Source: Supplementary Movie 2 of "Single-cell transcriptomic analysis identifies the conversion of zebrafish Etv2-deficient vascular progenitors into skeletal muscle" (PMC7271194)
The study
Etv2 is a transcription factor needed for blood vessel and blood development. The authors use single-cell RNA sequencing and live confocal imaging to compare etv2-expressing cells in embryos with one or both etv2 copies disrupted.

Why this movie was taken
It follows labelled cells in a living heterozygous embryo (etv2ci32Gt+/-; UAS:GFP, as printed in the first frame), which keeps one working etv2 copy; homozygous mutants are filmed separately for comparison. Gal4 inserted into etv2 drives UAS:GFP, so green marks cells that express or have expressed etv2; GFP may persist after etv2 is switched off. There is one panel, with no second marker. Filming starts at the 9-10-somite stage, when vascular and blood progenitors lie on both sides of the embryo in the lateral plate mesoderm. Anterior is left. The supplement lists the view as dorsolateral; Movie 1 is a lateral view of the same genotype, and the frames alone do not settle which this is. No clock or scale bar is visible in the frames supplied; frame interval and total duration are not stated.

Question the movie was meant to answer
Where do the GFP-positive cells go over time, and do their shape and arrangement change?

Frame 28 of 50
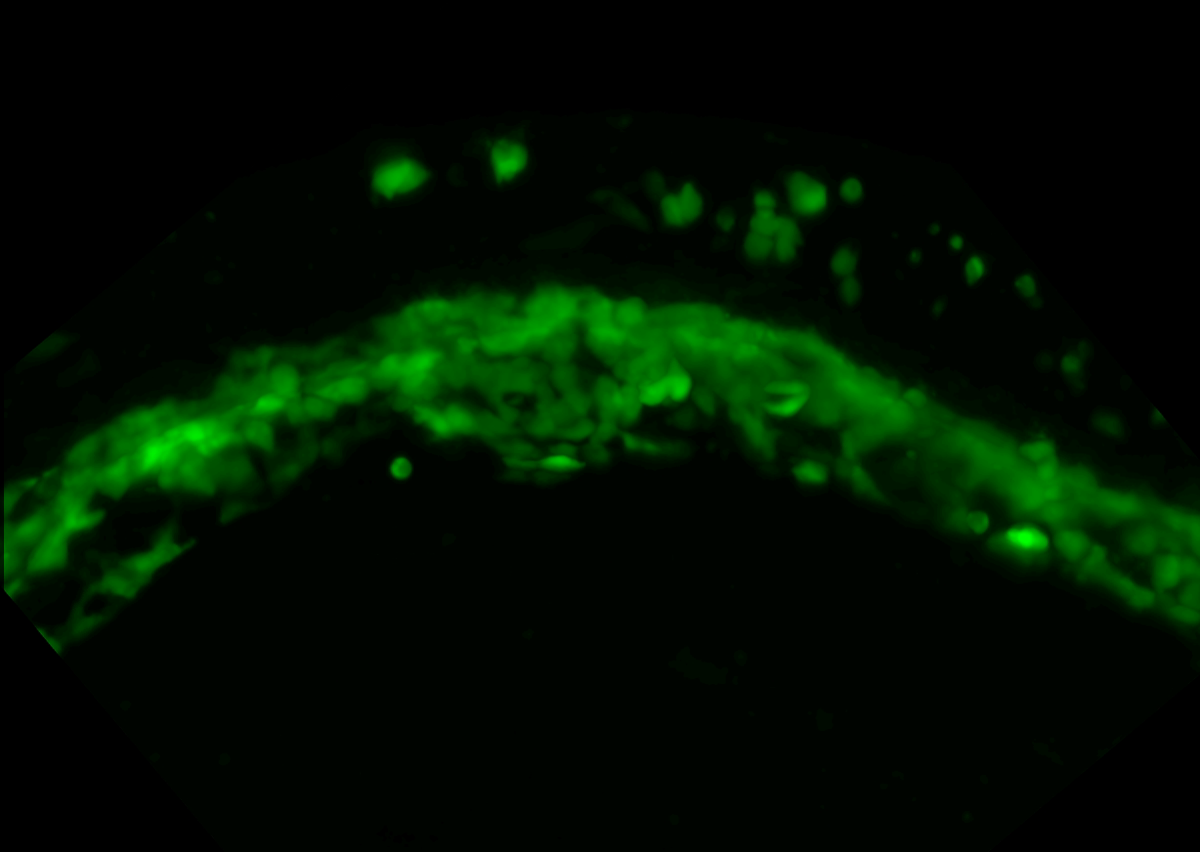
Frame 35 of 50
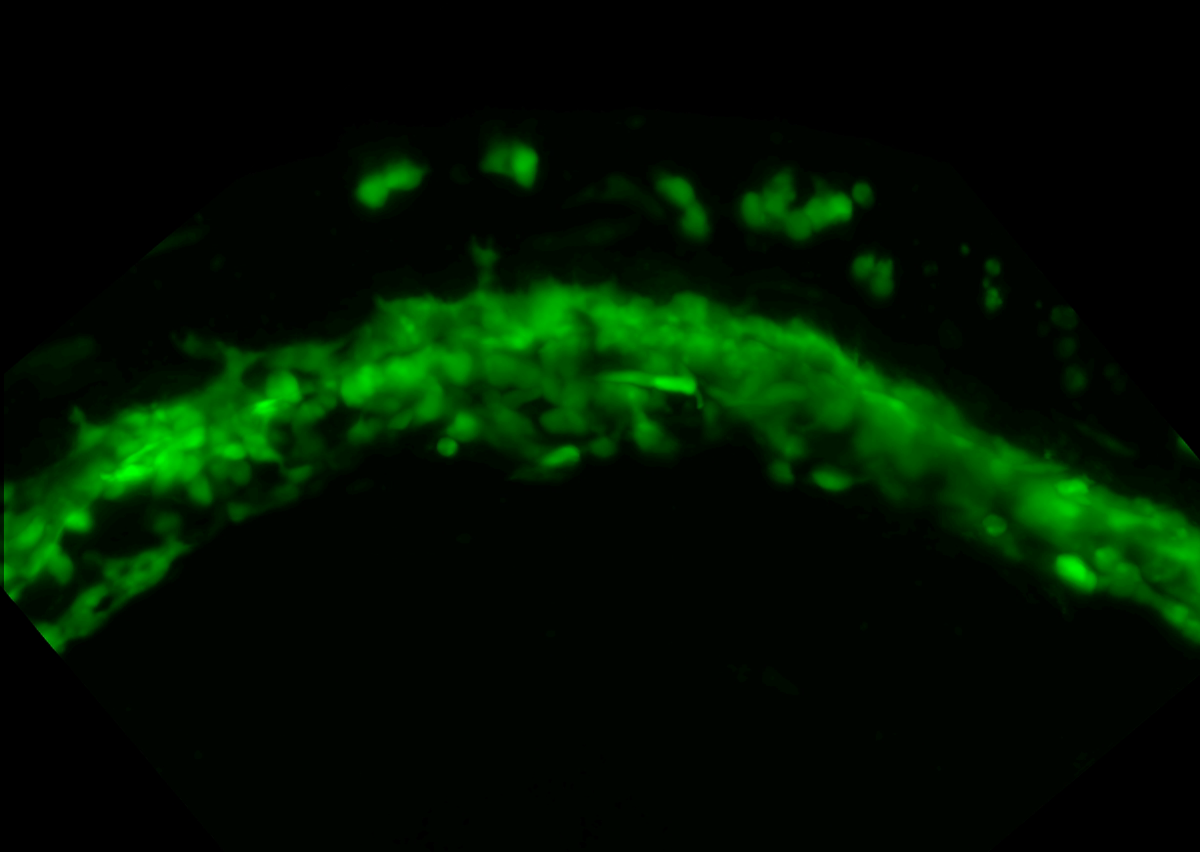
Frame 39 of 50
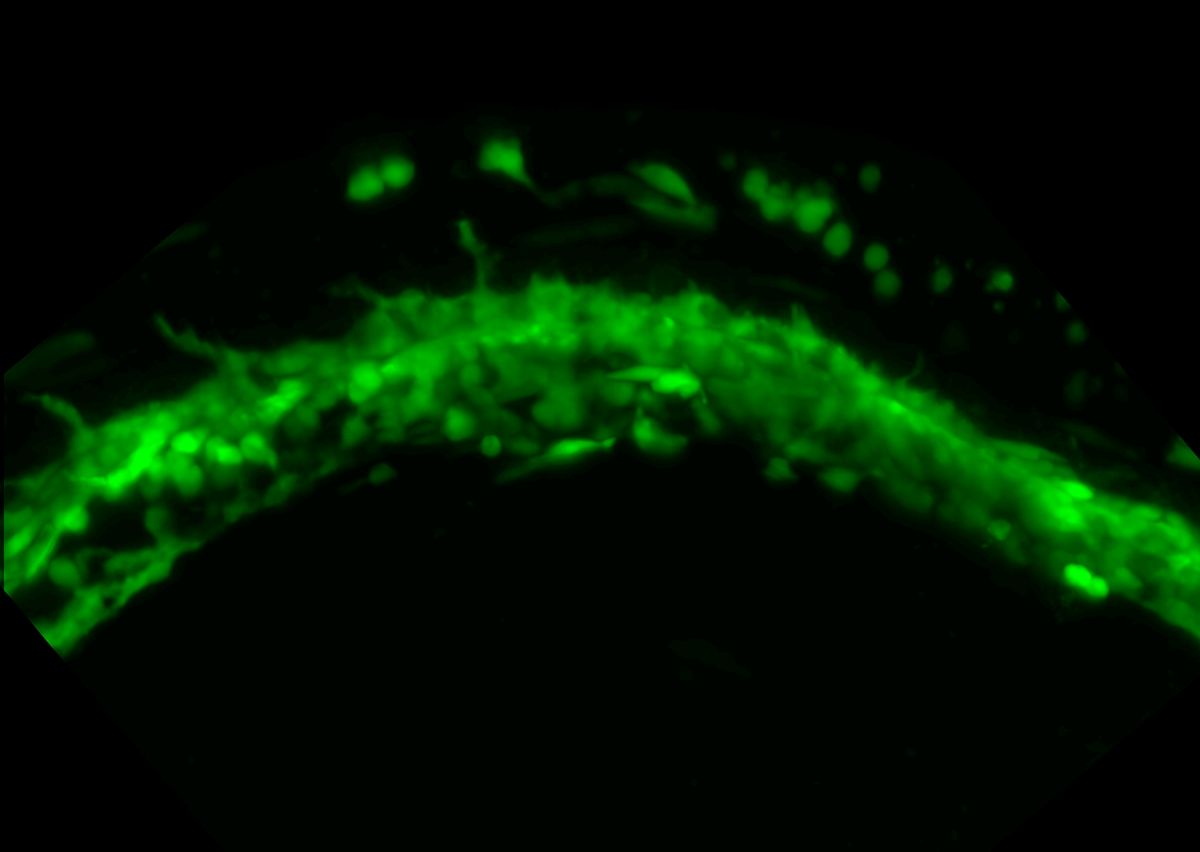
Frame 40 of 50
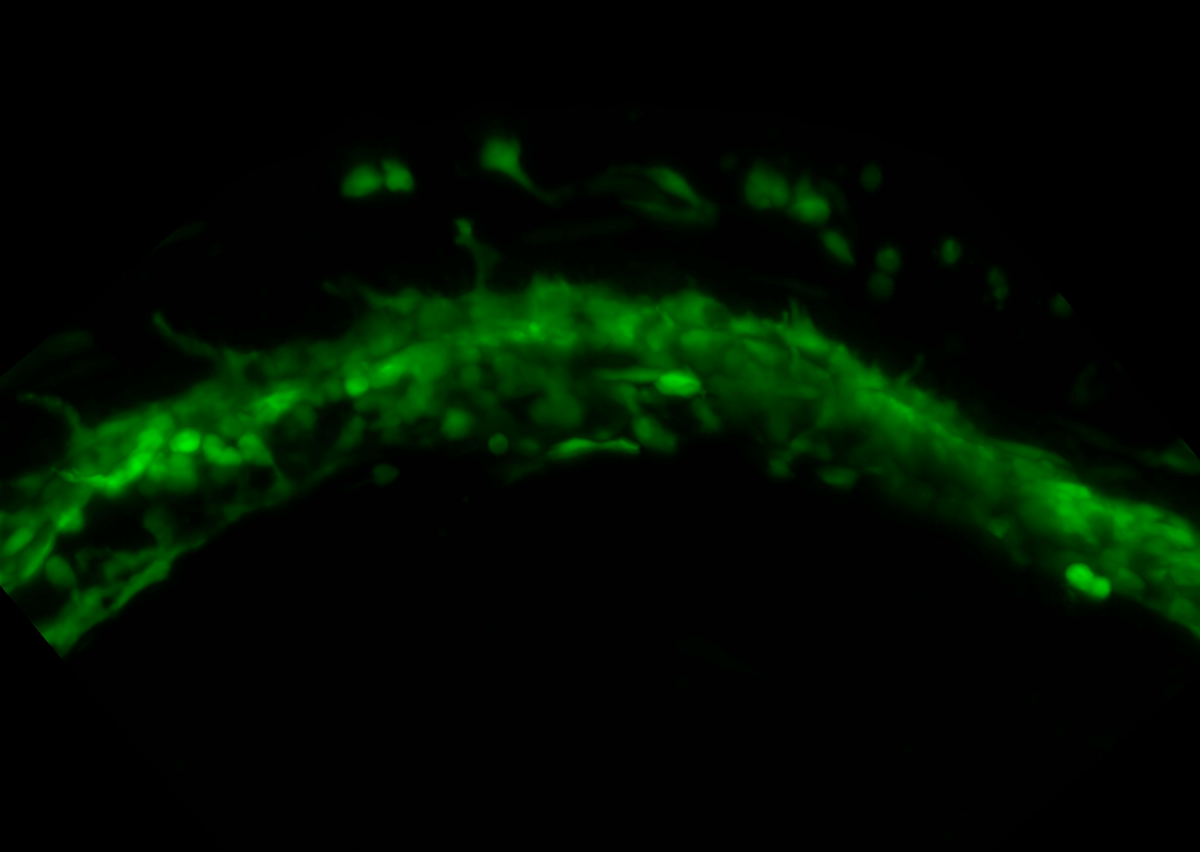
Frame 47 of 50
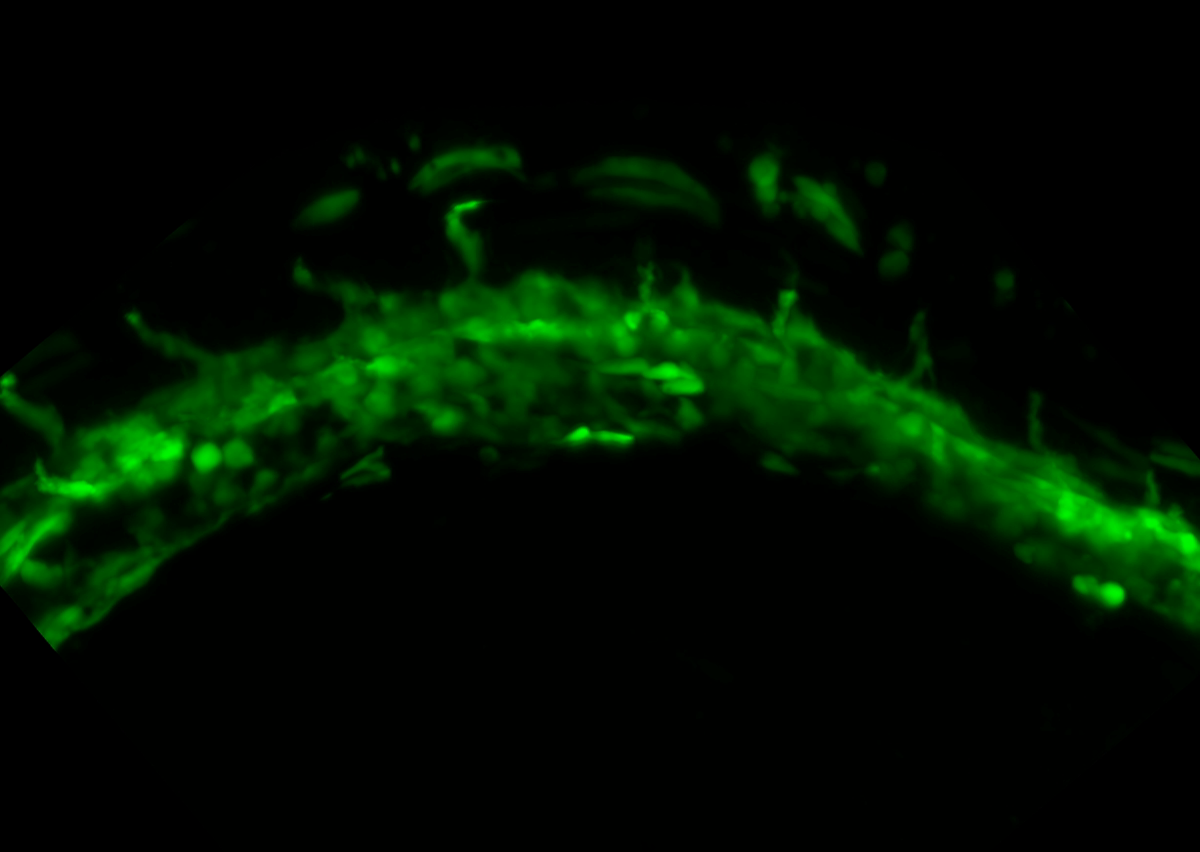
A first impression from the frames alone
Labelled stragglers go from round to long trunk-aligned spindles with one etv2 copy intact. Seen: several cells that stay dorsal, round or teardrop-shaped through about frame 35 become long spindles parallel to the trunk by frames 43-50. One first extends a long tail-directed process, and a clump draws out into overlapping spindles. Established: the study reports labelled cells becoming myocytes in homozygous mutants. Inference: cells that fail to join the vessel may switch to a muscle-like fate even in a heterozygote, so local position or low Etv2 dose may matter. Ectopic reporter expression in muscle precursors would look the same.

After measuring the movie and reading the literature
Stray blood-vessel precursors become muscle-like fibres
In a fish embryo with one working copy of the vessel gene etv2, a few labelled cells that never reach the forming vessel stretch into long fibres along the trunk, which the authors themselves label as muscle cells in a figure made from this same movie.

During vessel formation, labelled precursors leave both lateral plates and gather at the midline. The first reader saw that some bright far-side cells do not gather and later stretch into fibres. That is correct for some cells: of 4 compact cells or groups seeded at frame 30, 2 became long spindles, 1 elongated modestly, and 1 could not be followed. Cell A goes from aspect ratio 1.2 and 34 px to 3.8 and 109 px; the B group goes from 37 to about 128 px and ends as two parallel spindles. Other cells in the field remain round at frame 50. The brightness step at frame 40 does not change shapes.

What this movie cannot show comes next. It has no muscle marker, no lineage label and no matched etv2-intact control. Muscle identity, origin and cause are therefore inferred from other evidence or untested.

Measurements against a simple story: shapes fluctuate before elongation (A 1.9 at frame 15; B 2.1 at frame 24; L 2.7 at frame 36, then 1.1 at frame 42), one neighbour is elongated by frames 26-30, and the right-hand clump draws out only in part. Automatic counts do not rise consistently in either heterozygous movie.

By eye the change repeats in 4 of 4 other movies, which are 3 embryos, only 1 of them heterozygous.

The muscle reading rests on the paper: 3 myocytes per heterozygote against 18.5 per homozygote, muscle actin overlap in 7/8, and myod/GFP cells in 11/11. The authors attribute the heterozygous cells to partial loss of etv2, as two intact-etv2 reporters showed none; those reporters differ, so dose is likely, not proven. That failing to join the vessel causes the switch is untested; A and L are apart from the stream early.

Origin stays open. Later work finds etv2+ cells inside the dermomyotome, though lacking myoD, and the authors softened their lineage claim when asked for tracing. The far stripe is too blurred early on to decide.

Nothing is left as new. Supplementary Fig. 13f, taken from this movie, labels two of these spindles as myocytes, and its legend says some heterozygous cells stay lateral and elongate into muscle; the text and Fig. 4f agree. A correct observation, already published by the authors.

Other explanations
(1) Somite-derived bipotent endothelial/muscle precursors instead of LPM stragglers: about 40%; a rival on origin, not on muscle fate. For: PMC10495111 reports 1-2 etv2+ cells per somite with pax3a in the dermomyotome; myod/GFP cells lie at the somite edge; authors softened the lineage claim to 'suggested' when asked for tracing. Against: the same paper says somitic etv2+ cells lack myoD, and Movie 4 follows 1 homozygous cell from the LPM into the somite. Not decidable here: 2 of 3 spindle-forming seeds (A, L) track to frame 5, B fails before frame 15, and the far stripe is blurred. (2) Ectopic reporter in ordinary muscle precursors: about 8%. Against: dose dependence; etv2:mCherry also marks the cells, 9/10. (3) Elongated endothelial cells: about 3%; spindles are detached and run along the trunk, unlike sprouts in the same frames. (4) Drift, focus or display change: under 3%; round cells in the same field stay round.

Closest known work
Nearest: PMC7271194 (source, opened): same movie, same cells, same conclusion including partial dose. Nothing of substance is left as new. PMC10495111 (opened, passages): etv2+ somite cells related to muscle progenitors; direction there is muscle precursor to endothelium. PMC8370765 (opened, passages): npas4l mutation or etsrp knockdown lets mesoderm form beta-cells; cites the source; different fate. PMC3708712 (opened, returned passages uninformative, abstract used): Etv2 overexpression turns fast muscle into endothelium, the reverse direction. PMC9203129 (not opened, abstract): Etv2 thresholds in mouse, different fates.

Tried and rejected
Display-step artefact: rejected. Backward tracking to the far stripe: A and L reach frame 5, B loses identity before frame 15 (area above 6,000 px), right round cell also lost; origin unresolved. Automatic spindle counts: rise in both homozygous embryos, no consistent rise in either heterozygote, so unreliable for the heterozygous claim. Heterozygote delay: main cell A elongates about 720-780 min (inferred 17 min per frame from Supplementary Fig. 13), Movie 5 cells from about 330-370 min, but Movie 1 heterozygous cells at about 400-500 min and the faint main-movie cell by about 430-490 min speak against it; rejected. Round-cell track in a check hopped to neighbours and was discarded.

